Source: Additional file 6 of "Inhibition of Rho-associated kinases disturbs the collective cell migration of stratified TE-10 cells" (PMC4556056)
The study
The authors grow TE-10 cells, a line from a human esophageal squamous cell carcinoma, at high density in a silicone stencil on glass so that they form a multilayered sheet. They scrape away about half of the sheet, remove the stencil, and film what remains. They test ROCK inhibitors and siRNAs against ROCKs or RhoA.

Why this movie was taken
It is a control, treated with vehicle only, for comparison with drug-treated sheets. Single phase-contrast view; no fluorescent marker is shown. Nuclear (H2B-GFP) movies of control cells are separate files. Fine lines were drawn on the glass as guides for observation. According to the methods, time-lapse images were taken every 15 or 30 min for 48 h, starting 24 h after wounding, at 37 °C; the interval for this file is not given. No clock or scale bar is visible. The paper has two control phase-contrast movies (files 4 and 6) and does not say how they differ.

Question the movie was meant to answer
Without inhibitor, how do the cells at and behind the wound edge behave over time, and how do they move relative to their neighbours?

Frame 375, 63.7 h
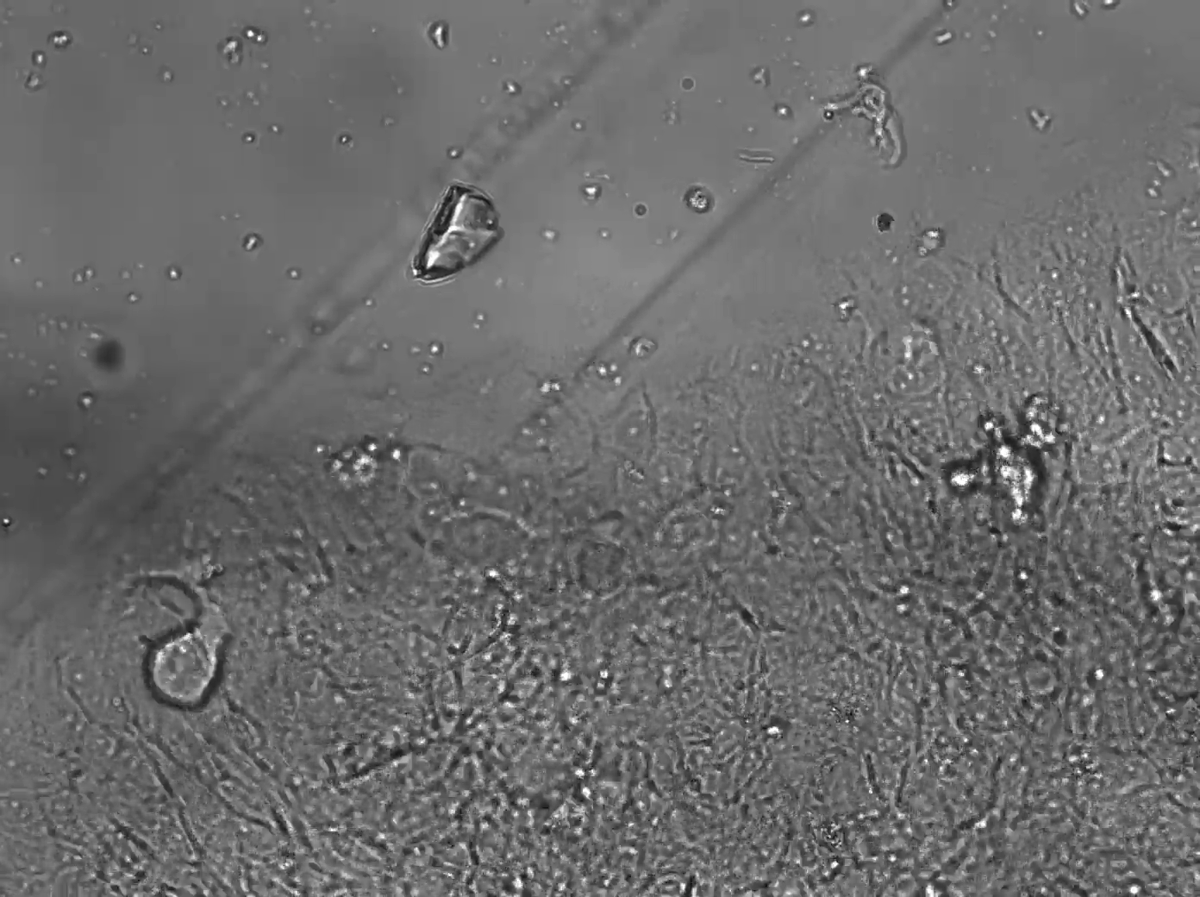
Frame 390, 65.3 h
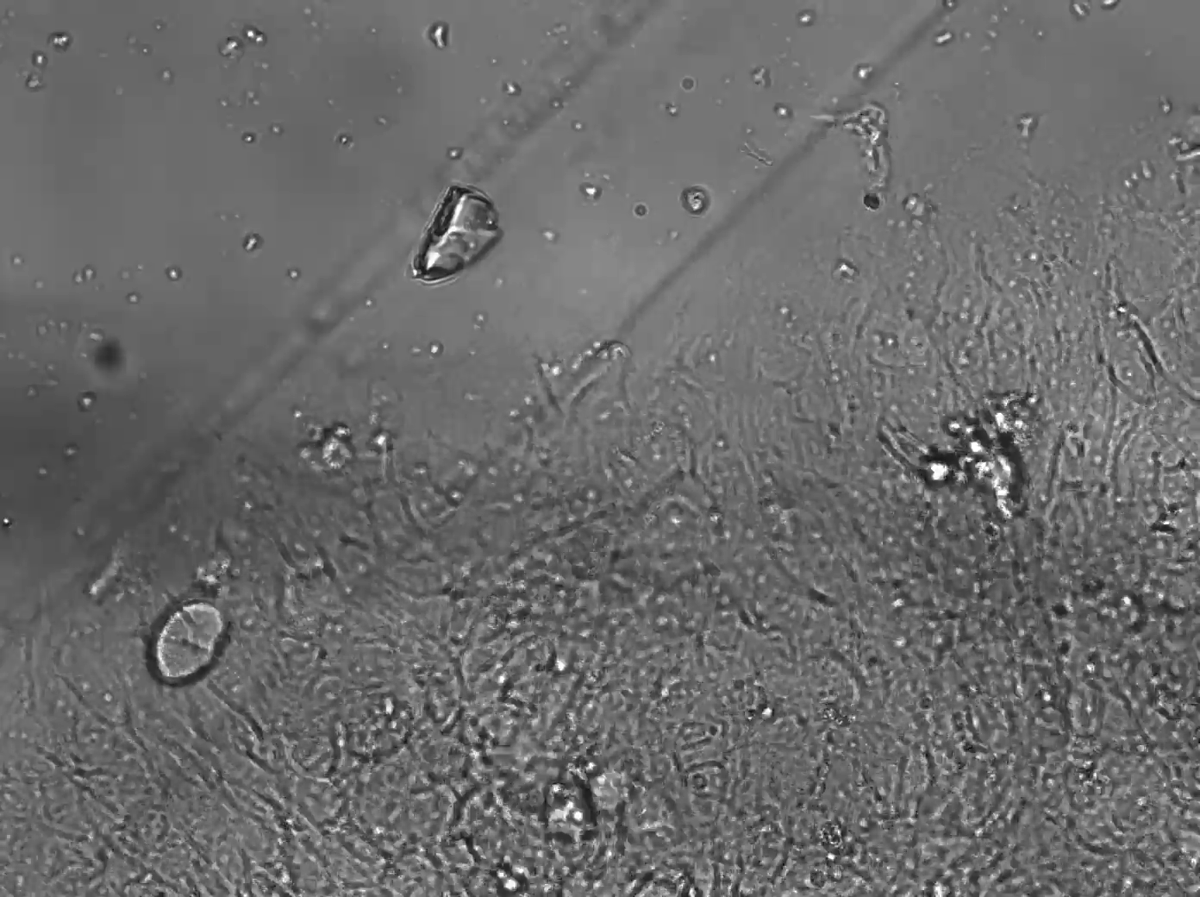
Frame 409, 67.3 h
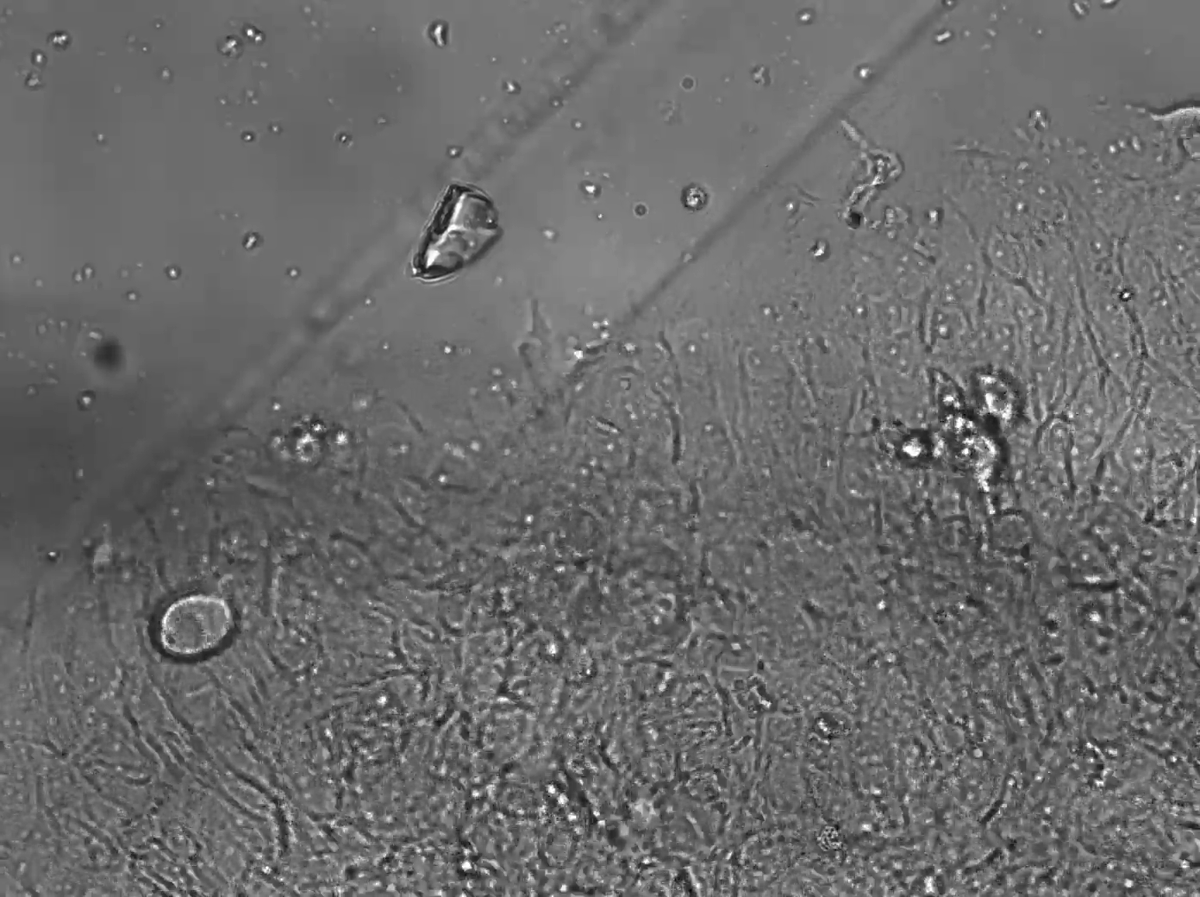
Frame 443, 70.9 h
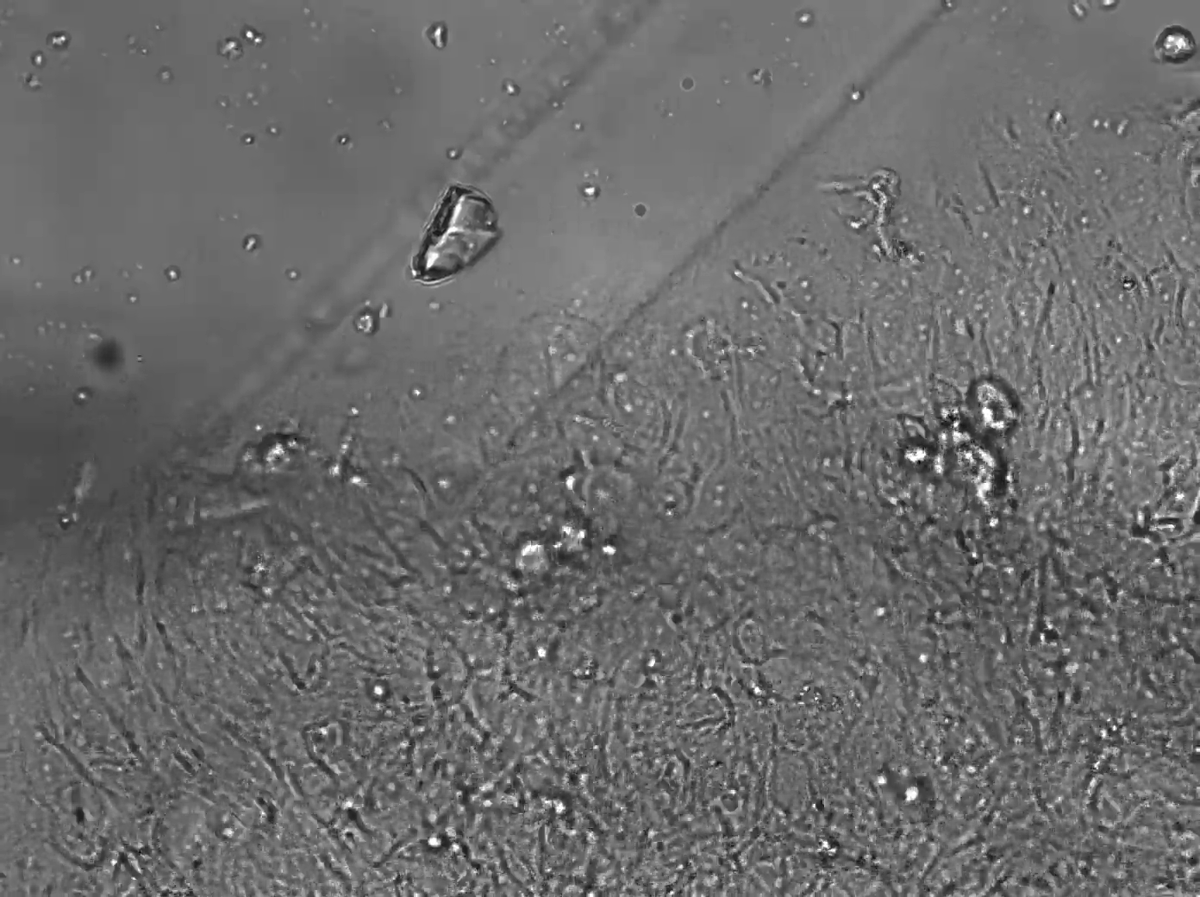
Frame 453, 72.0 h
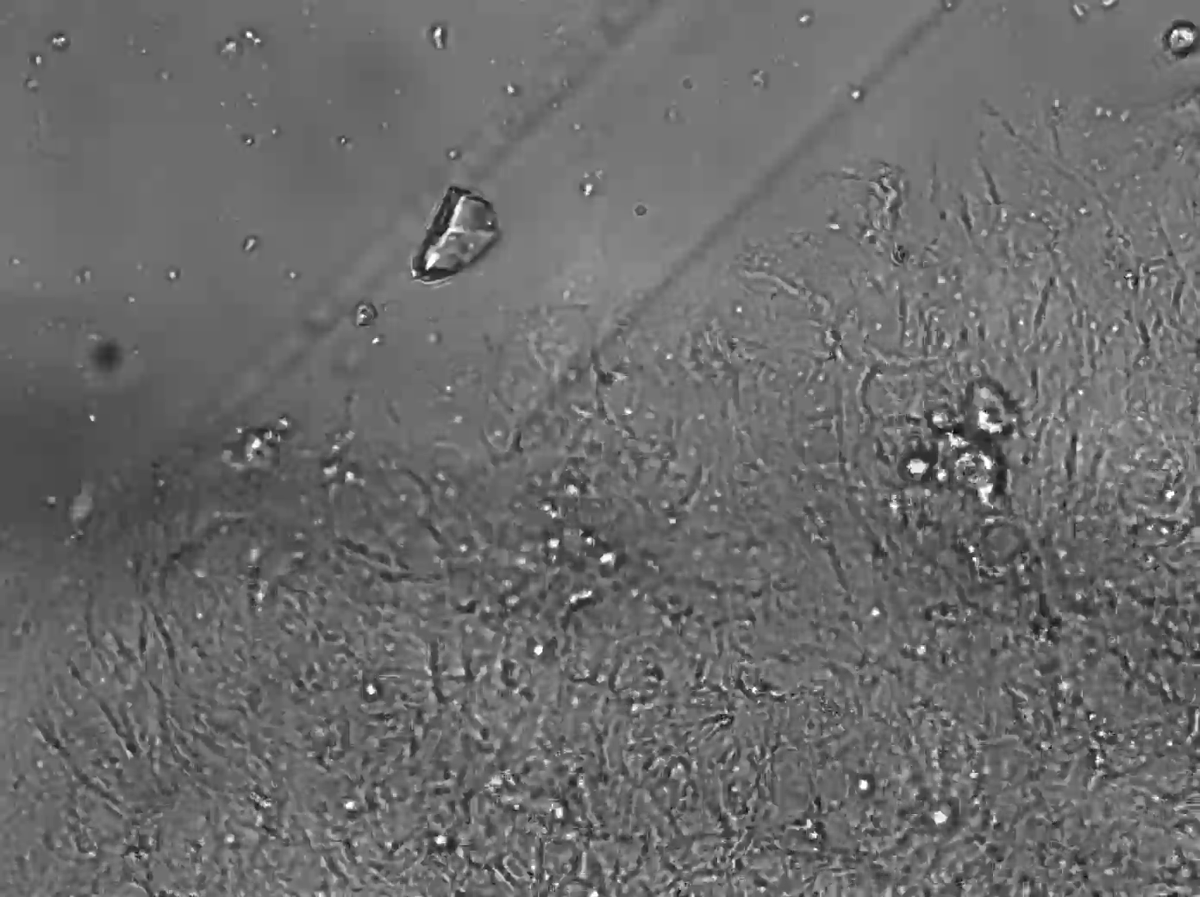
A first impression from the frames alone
Two long-stationary particles move in opposite directions and converge when the sheet reaches them. The branched fragment keeps its place from about 34 h to about 62 h. It then shifts steadily back toward the sheet until about 70 h and nearly stops. The dark speck below it is fixed from 24 h to about 60 h, then moves forward between about 61 and 65 h and ends up beside the fragment. The large angular fragment and other distant specks stay put, so stage or medium drift does not explain this. The notes record cell outlines surrounding the fragment but not this convergence. Retrograde actin flow in a leading lamella can carry attached particles rearward, while cell bodies can carry material forward, so the pair may mark a convergence zone between lamella and cell body. The onset also dates the arrival of lamellae too thin to see. The speck's continuous identity is an inference.

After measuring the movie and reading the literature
Leading cell carries one particle, draws another in
In one field, one bit of debris moved forward beside the nucleus of a leading cell and later ended up behind it, while a second bit lying farther ahead shifted backward onto the same cell; why they moved was not tested.

What cannot be settled comes first: no membrane or actin marker and no perturbation is available for this field, so the cause of the movements is untested. What is seen is one pair of particles at one leader cell.

The dark speck is fixed in 67 of 67 exposures up to 57.6 h. It then wanders sideways, travels about 99 px forward and right between 62 and 65 h, turns left and comes back. The branched fragment pivots between 62.7 and 63.2 h and shifts toward the sheet until about 69 h. They meet at about 65-68 h. Distant debris moves less than 3 px. The first reader's observation is confirmed, with two corrections: the speck starts near 58 h, and most of its forward run is later reversed.

Additional file 7 is the nuclear movie of the same field, registered to about 3 px. From 62.7 to 66.2 h the speck stays 23-33 px from one leader nucleus. Its steps match this nucleus better than 24 of 25 other tracks at 62-67 h and 36 of 36 at 67-72 h. Two results go against a simple reading. At 58-62 h there is no match (r=0.05), and over 58-68 h the nearest neighbour nucleus fits slightly better (0.57 against 0.52). Transport by cells is therefore well supported; transport by this leader alone is less certain. Later the speck passes to about 65 px behind the nucleus.

The fragment pivots when its tip is about 100 px ahead of that nucleus. Pulling by a thin lamella is a fair inference: fixed control sheets show broad cytoplasm ahead of front nuclei (Additional file 2), and a small bead about 70 px ahead of the same nucleus also goes rearward before riding forward. Loosening by flow or a fine tether is not excluded.

A fixed convergence zone is not supported. The speck crosses to the rear of the nucleus, and of 6 debris items reached by the sheet 2 first went rearward, 2 forward, 1 hardly moved and 1 jumped. The two-way meeting was seen in 0 of 2 other phase-contrast movies, although debris was moved on arrival in 2 of 2.

The paper does not report debris transport (Figs 1-3, 5, 6 and Additional files 2, 3). The nearest known result is clearance of microparticles by spreading monolayers (PMC5691206), with rearward bead carriage on lamellipodia (PMC5299216). This adds one worked example of a known kind.

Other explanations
(1) Stage or medium drift: distant debris moves no more than 2.7 px; 0.02. (2) Speck swapped for another particle: 67 of 67 early exposures fixed and continuous short steps afterwards; 0.02. (3) Speck carried by the sheet as a whole or by the next cell rather than this leader: for, the nearest neighbour nucleus fits 58-68 h as well (0.57 against 0.52) and one distant track fits 62-67 h better; against, own nucleus above 24 of 25 and 36 of 36 in the two later windows; 0.25. (4) Fragment comes loose or is moved by medium flow: a ribbon drifts in later, the ring particle jumps and the pivot is abrupt; against, it then shifts toward the leader for hours and stops there; 0.15. (5) Fine tether or filopodium: one faint line near the speck in one exposure; 0.1. (6) Fragment is a living piece that contracts: its arms shorten, but it was in place for about 30 h; 0.1. (7) Speck inside the cell or on its surface: not separable in one view.

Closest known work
PMC5691206 (opened), nearest: spreading monolayers take up microparticles at their edge and clear the substrate. Same: front cells pick up particles resting on the substrate. Different: applied particles, bulk clearance; no single particle against a leader nucleus in the passages read. PMC5299216 (opened): a bead set on the lamellipodium edge of 3T3 fibroblasts is carried rearward, mainly by actin polymerisation. Same: rearward carriage. Different: single fibroblasts, optical trap, short times. PMC2195451 and PMC2535565: abstracts only. Left as new: one worked example of both fates on one leader cell in a stratified carcinoma sheet.

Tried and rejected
Two early speck trackers lost the particle after about 62.7 h; replaced by one checked on every panel from 58 h to 70 h. Temporal-difference maps for an unseen lamella gave no clear signal; compression flattens low contrast, so no weight either way. Two top-edge references failed template matching (NCC below 0.3). Fragment segmentation after about 66 h not used. The first-version step correlations (0.79 x, 0.42 y) covered a chosen window; same analysis gave 0.22 and -0.28 for 57.9-62 h, against coupling at onset. Comparison with other nuclei weakened the claim that this leader alone carries the speck. Rejected: a rule that debris first moves rearward (2 of 6). No length scale for this file, so distances stay in pixels. No claim on ROCK or Rac.

